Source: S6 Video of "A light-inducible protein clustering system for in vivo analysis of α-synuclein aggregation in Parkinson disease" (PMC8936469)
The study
The authors fuse human α-synuclein to CRY2olig, a plant protein that clusters under blue light, and to mCherry (LIPA-α-syn). They use blue light to control α-synuclein aggregation in cultured cells and in the mouse brain, and test what follows.

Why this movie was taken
It compares activity of striatal neurons in freely behaving mice before and during midbrain light stimulation. Virus delivers LIPA-α-syn to the substantia nigra and the calcium sensor GCaMP6s (brighter when calcium rises) to the striatum. An optic fibre lights the nigra for 1 h every second day over 7 days, before recording; a GRIN lens images the dorsal striatum. Greyscale shows the GCaMP6s signal. Left panel: baseline; right panel: stimulation day 5. The caption also mentions a recording after stimulation, but no such panel is seen in the frames checked. The printed clock runs from 0 to 594.6 s. Scale bar 20 µm.

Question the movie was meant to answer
Does calcium activity of striatal neurons differ between baseline and stimulation day 5, and if so, how?

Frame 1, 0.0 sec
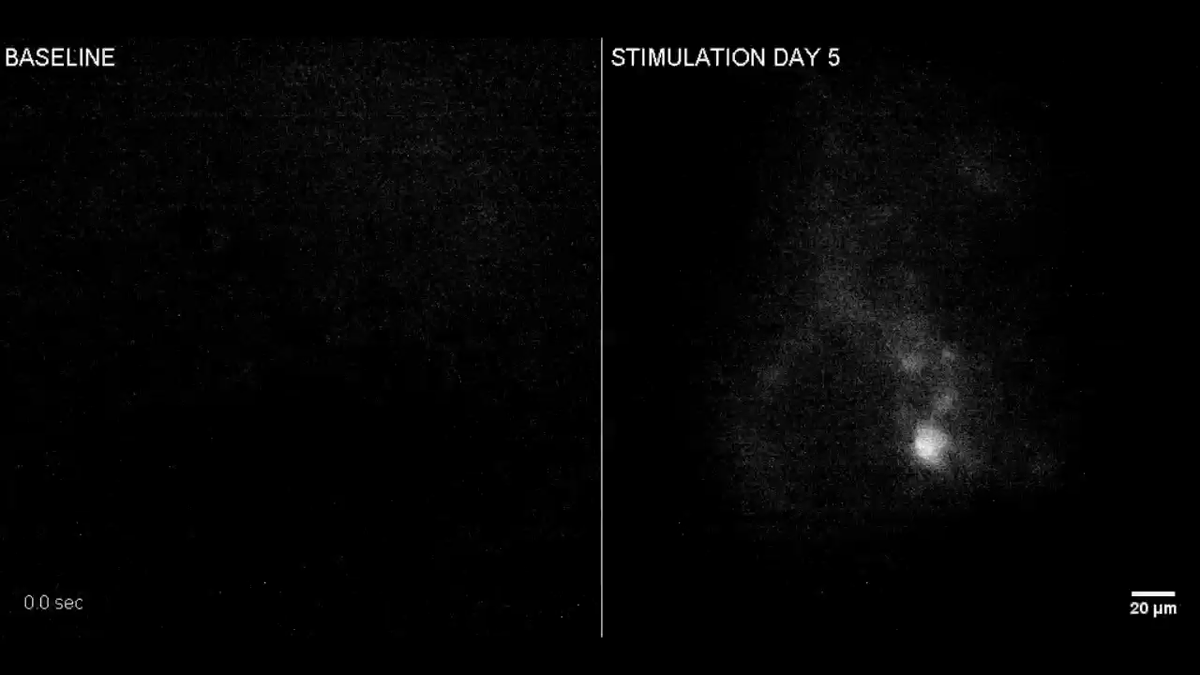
The striatal neurons here sit downstream of the nigral dopamine neurons that carry LIPA-α-syn. Most neurons of the mouse dorsal striatum are spiny projection neurons, held near a hyperpolarised resting potential by potassium conductances and fired only by convergent cortical and thalamic glutamate input. Dopamine from nigral axons tunes that response, generally raising excitability through D1 receptors and lowering it through D2 receptors. Spiking opens voltage-gated calcium channels, and GCaMP6s reports the rise, lagging and outlasting the spikes. The experiment asks whether clustering α-synuclein in the nigra, and so probably disturbing dopamine release, alters striatal activity. In other dopamine-depletion models, D2 neurons often become overactive and D1 neurons underactive; GCaMP6s alone cannot separate them here.

At time zero, the baseline striatum is quiet, with no cell body rising above a very faint background. On stimulation day 5, one neuron already has strong GCaMP6s signal in a soma about 15 µm across, fitting a spiny projection neuron, with a few dimmer spots beside it and diffuse haze, probably neuropil and out-of-focus cells. That suggests raised calcium, but a single frame cannot separate firing from high resting calcium or sensor expression, or from differences in focus or display scaling between sessions.

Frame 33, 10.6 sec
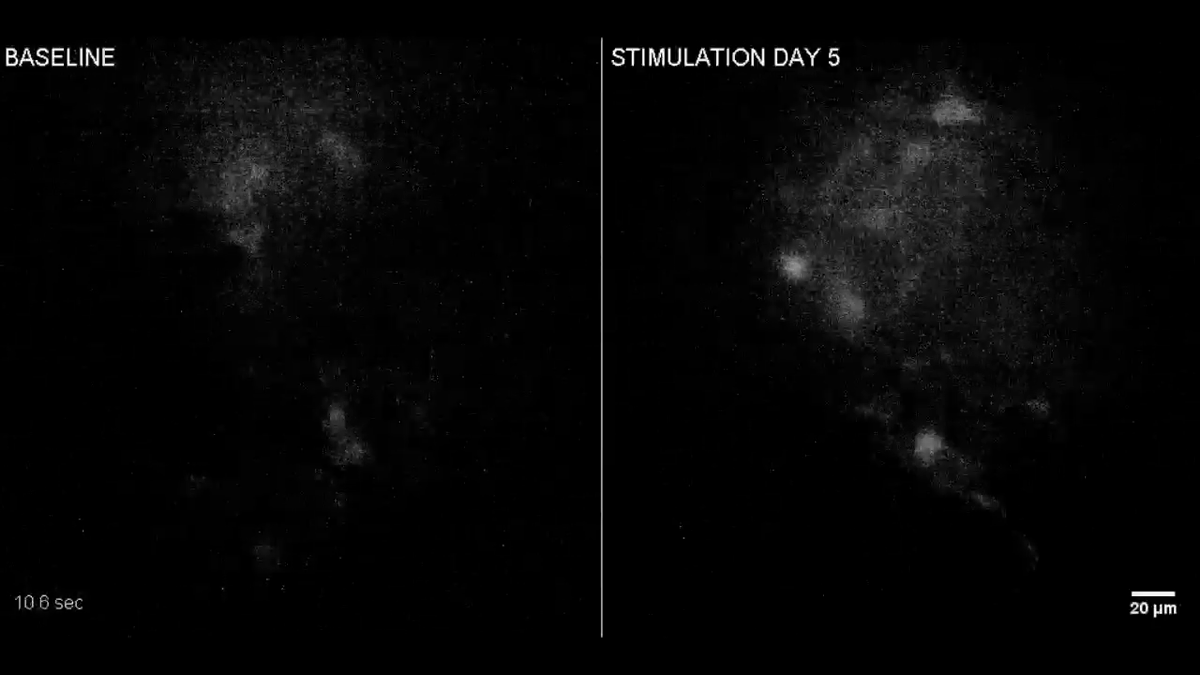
Striatal neurons are firing in brief, separate episodes in both sessions. On stimulation day 5, the soma that was bright at time zero fades over about 6 s, then partly brightens again by 10.6 s. This decay fits spiking that stops, followed by calcium pumping and buffering and the slow release of calcium from GCaMP6s. It argues against fixed high resting calcium or sensor expression as the cause of that cell's signal. A second neuron, dark at 6.6 s, is strongly lit by 8.6 s and already dimmer at 10.6 s, when several other cells and the surrounding haze rise. Because the cells change at different times, a focus shift alone is unlikely.

Baseline striatum is not silent either: a few cells light briefly at 1.6 s, and at 9.6 s a wide patch of haze with at least five brighter spots rises and collapses within about 1 s, leaving a smaller dim group at 10.6 s. Such group rises probably reflect shared cortical or thalamic drive; in other work, striatal ensembles fire with movement, but behaviour is not shown here. The collapse is fast for GCaMP6s, so frame-by-frame background subtraction may exaggerate it. Day 5 transients look stronger so far, though ten seconds is too short to judge.

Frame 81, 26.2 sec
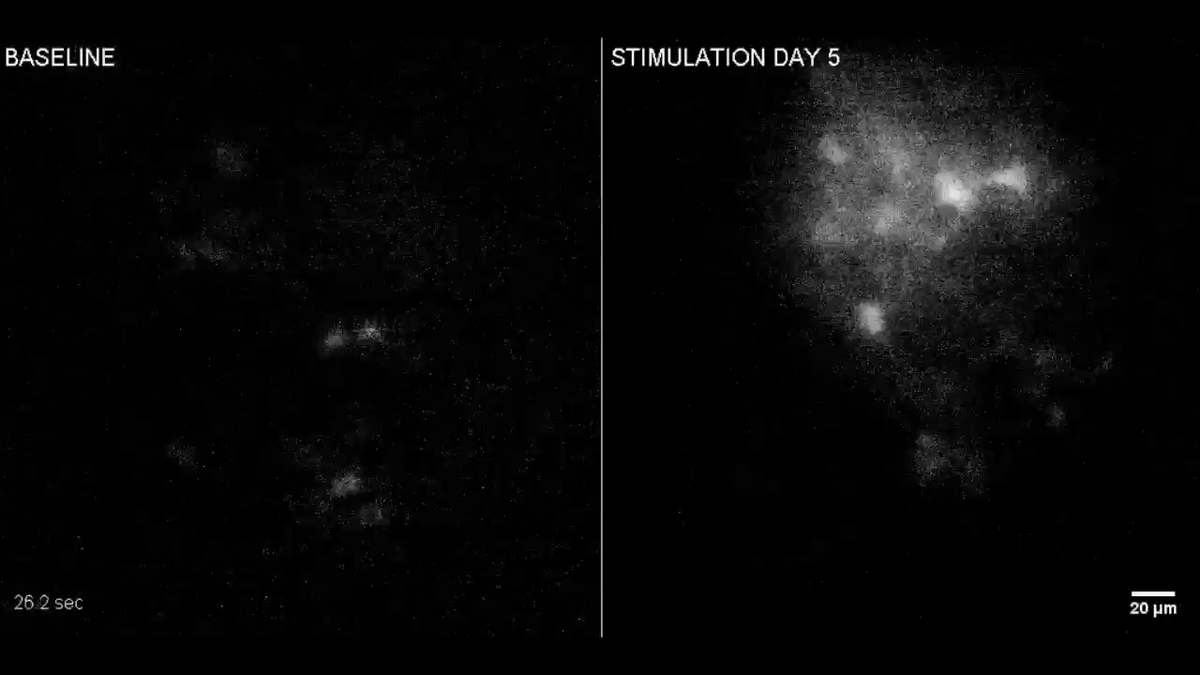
On day 5, striatal neurons take turns, and one is driven again and again. The soma that was bright at time zero, at the lower edge of the active field, carries signal from 10.6 to about 24 s, dips near 15 s, peaks near 18.6 s and is almost dark by 26.2 s. GCaMP6s signal usually decays within a few seconds, so repeated bursts probably kept reloading calcium; a prolonged depolarised state or an interneuron are both possible. A thin beaded process, probably a dendrite, leads about 65 to 70 µm away from it between 10.6 and 13.6 s. Its neighbour lights by 18.6 s and fades over about 5 s.

A nearby group rises with its surrounding haze at 12.6 s, and a partly different set does so at 26.2 s, while the long-active cell falls. That opposite change supports separate ensembles under shared local input.

Baseline cells are weaker but not uniformly dim: one soma reaches nearly half the display range at 14.6 to 15.2 s, the field nearly empties at 20.6 s, and a close pair of spots lights together at 25.6 s. Day 5 looks more active, consistent with altered dopamine tone, but sensor expression and field differences remain unexcluded.

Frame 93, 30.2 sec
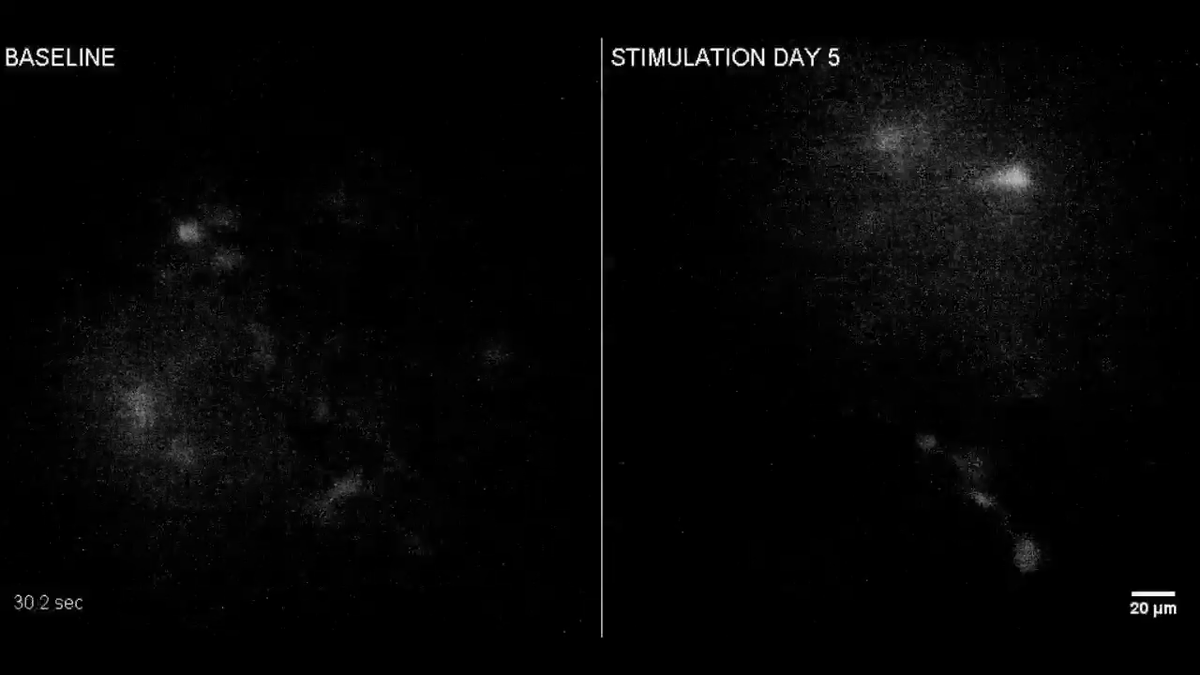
The day 5 ensemble shuts down one cell at a time, which fits a shared burst of excitatory input ending while individual neurons keep their own firing histories. One bright soma loses more than half its signal by 27.6 s, just as two others nearby peak. Those two then fade along with the surrounding haze, probably neuropil and out-of-focus cells. A fourth cell beside them stays bright to 30.2 s, dimming only slightly, so it probably kept spiking rather than simply clearing calcium slowly.

Below this group, the beaded process re-emerges from 27.6 s as the haze falls, running about 67 µm from the site of the long-active soma to a small body at its far end. The far end brightens while the soma end stays dim. A varicose dendrite with local calcium entry would do this, but the small body could also be a separate cell at the end of the process.

Baseline neurons can also fire strongly: one compact soma, dark at 26.2 s, is brilliant by 27.6 s and below half of that by 30.2 s, as a diffuse glow rises elsewhere. Any day 5 difference therefore lies in event frequency, duration or recruitment rather than ability to fire.

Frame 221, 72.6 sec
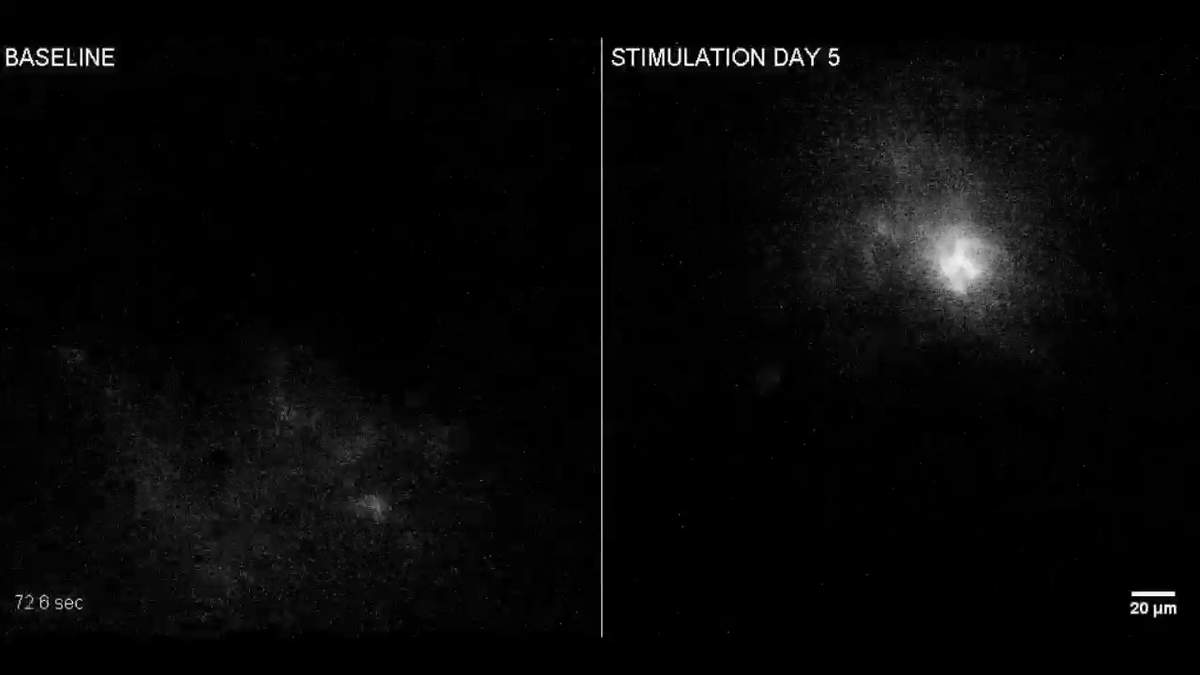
Day 5 striatal neurons fire in recurring bursts separated by quieter spells. Two of them go from dark to strong together between 36.2 and 37.6 s, which suggests a shared excitatory volley: a neuron with a blurred halo, probably deeper than focus, and, below it, the soma that was lit at time zero, now with its branches filled. The haloed neuron fades through 49 s, stays dark to about 70 s and is brilliant again at 72.6 s. That repeat suggests renewed drive to the same cell rather than damage-related calcium overload, which should not clear.

The beaded chain joins the lower soma at 37.6 s, so most of it is probably that cell's dendrite. Calcium there could reflect back-propagating spikes or strong synaptic input. The small body at its far end is lit at 56.6 to 58.4 s while the soma is dark, so that part is either a separate cell or a locally active stretch of dendrite. The soma fades by 49 s, flickers at 51.6 and 55.6 s, and returns with its branches at 63.6 s, with a newly lit cell beside it by 65.6 s.

Baseline neurons also cycle: an elongated cell glows at 44.6 s, a group with haze rises for about a second at 55.6 s, several somata appear from 64.4 s, then mostly haze. Both sessions have quiet spells, but day 5 bursts are stronger here, with focus and expression still unexcluded.

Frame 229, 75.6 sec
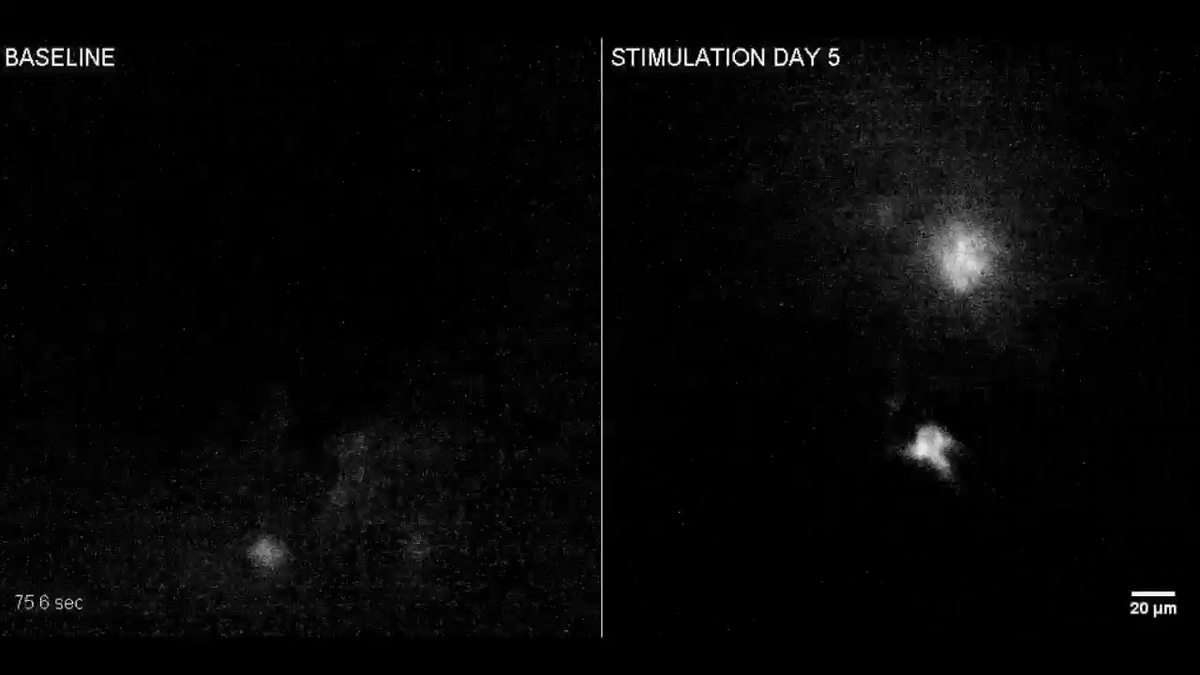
Striatal neurons in both sessions fire again, and the day 5 cells keep separate timing. As the upper day 5 neuron slowly dims, the branched neuron below, dark at 72.6 s, appears by 73.4 s and is brilliant by 74.6 s. A climb over about 2 s suggests a spike train adding calcium faster than GCaMP6s releases it. A small spot roughly 25 µm away rises with it, probably part of its dendrite. By 75.6 s that spot and a side branch have faded while the soma stays bright, as expected if thin processes, with more membrane per volume, clear calcium faster.

Baseline shows a brief ensemble: about five somata and surrounding haze are up at 73.4 s, fitting shared excitatory drive. By 74.6 s most have collapsed, leaving one lasting soma. The haze falls quickly for GCaMP6s, so movement or background processing may contribute. Baseline therefore recruits several cells briefly and dimly, whereas day 5 here has fewer, stronger, longer events.

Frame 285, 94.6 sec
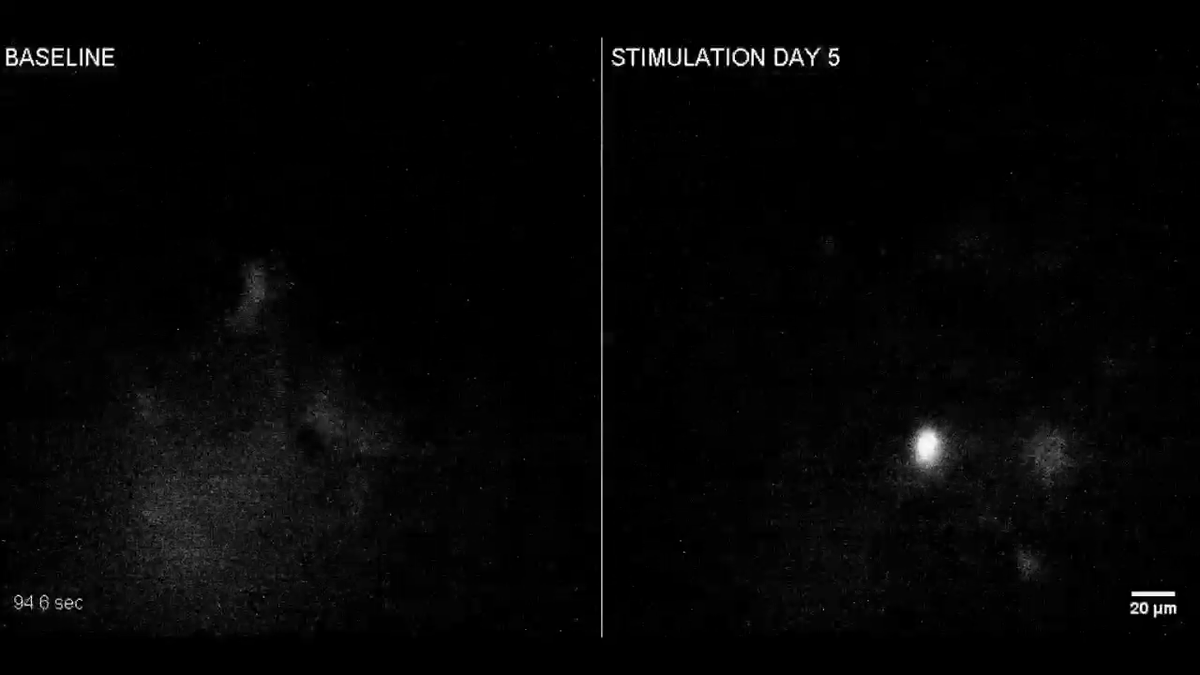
On day 5, the branched striatal neuron keeps reloading calcium for about 20 s, so its long event is probably a series of spike bursts. It dims to a small soma by 80.6 s, climbs again from 81.4 s and saturates the display from about 82.6 to 86.6 s, with signal about 60 µm along a process at 84.6 s. As the branches fade, an adjoining spot about 17 µm away lights from 88.6 s and is nearly gone by 92.4 s; it may be a neighbouring cell or a proximal dendrite. By 94.6 s the soma is again brilliant but compact, its connecting branches are dark, and only weak spots remain some 60 µm away. Strong synaptic drive may have opened dendritic calcium channels only in the earlier burst, though a second cell overlapping in depth is also possible.

The upper neuron instead fades over about 18 s, too slowly for simple GCaMP6s decay, suggesting dwindling spiking. A neighbour roughly 35 µm away is lit with the surrounding haze at 91.6 s, and both are gone by 94.6 s.

Baseline neurons form a dim group at 81.4 s that mostly clears by 84.6 s. The compact soma that fired at 27.6 s then lights to about half the display range at 85.6 s with a few dimmer cells and is gone by 88.6 s; haze and an elongated cell appear at 94.6 s. Day 5 also recruits several cells here, so my earlier “fewer” events does not hold; stronger and longer still does.

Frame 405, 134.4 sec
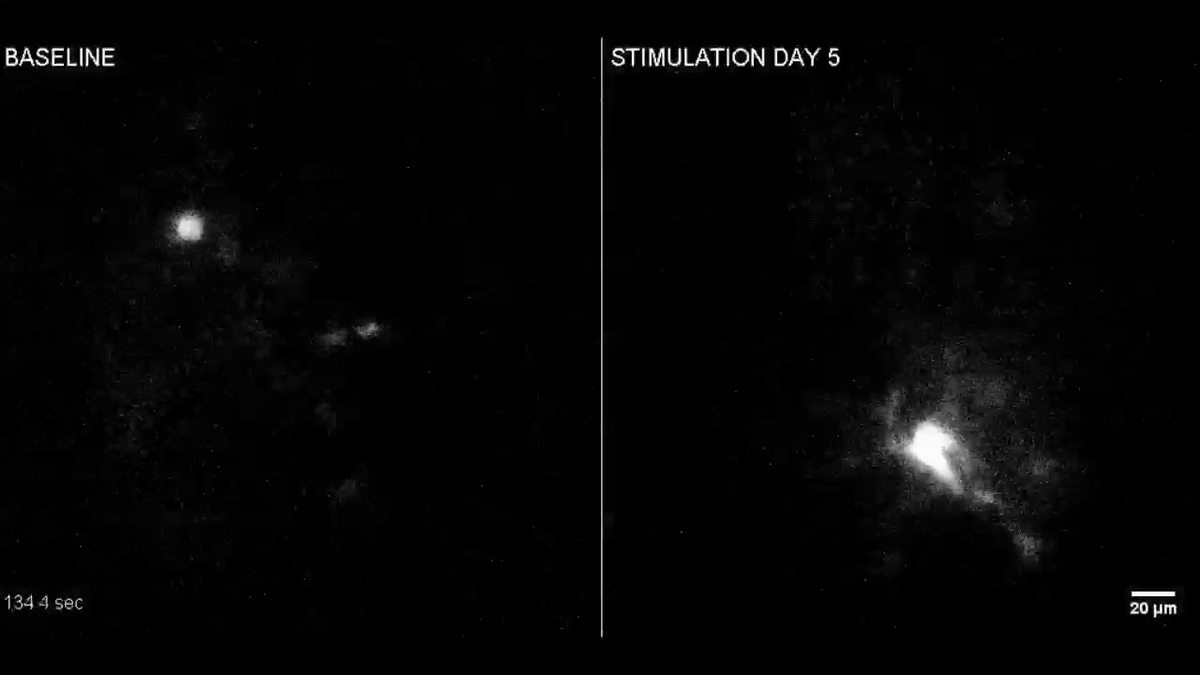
The branched day 5 neuron falls silent and then fires its most extensive event yet, so its calcium clearance still works. Its signal shrinks to a compact core and fades from 94.6 to about 114 s, too slowly for GCaMP6s decay in cytoplasm alone. Spiking probably dwindled, though a core only about 8 µm wide, smaller than the soma, could also be a nucleus that releases calcium late. The soma stays dark until 131 s. Its surroundings are not silent: at 123.8 s a spot about 17 µm from it and the body at the far end of the process light briefly. At 131.8 s the soma and branches rise, and by 133.8 s they are brilliant, with signal running about 65 µm along the dendrite to the far-end body. Converging cortical or thalamic input could drive such a burst, with back-propagating spikes or local synaptic input opening dendritic calcium channels.

Baseline neurons are the busier ones during this pause. Elongated upper cells fire from 106.6 to 112.8 s, and the compact soma lights strongly at 112.8 s, is joined by two neighbours at 120.8 s, goes dark by 127.8 s and returns at 133.8 s. Day 5 activity is therefore not uniformly higher; its clearest difference here is the intensity of single events, with focus and sensor expression still unexcluded.

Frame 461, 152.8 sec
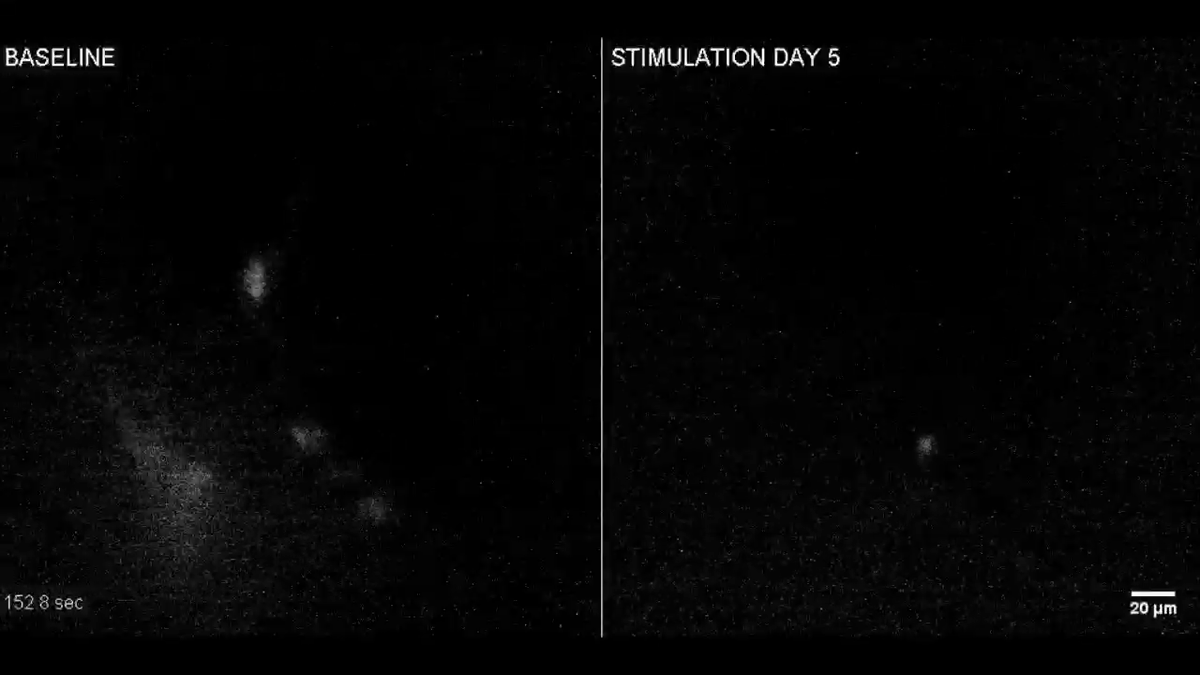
The branched day 5 neuron winds down after its strong burst, and its branches empty before its soma. Signal along the process weakens by 137.8 s and is nearly gone by 143.4 s. The soma dims overall but rebounds at 142.8 to 143.4 s, as haze and two spots rise nearby, so a later, weaker volley probably reloaded it. That rebound supports continuing spikes as one cause of the 18 s somatic tail. What is left at 152.8 s is a core only 6 to 7 µm wide, well below the 15 µm soma. It could be the nucleus holding calcium after the cytoplasm has cleared; slow extrusion of a large load is also possible. The far-end body outlasts the connecting process and is visible at 143.4 s alongside a newly lit spot nearby, so reading it as dendrite is insecure; it could be another cell.

Baseline neurons turn over faster: the compact soma is almost dark within 3.4 s. A close pair active at 134.4 s reappears at 149.4 s, suggesting shared input or one cell and its process, then goes dark by 152.8 s as an elongated cell lights. Baseline now engages more cells, whereas day 5 has one prolonged event.

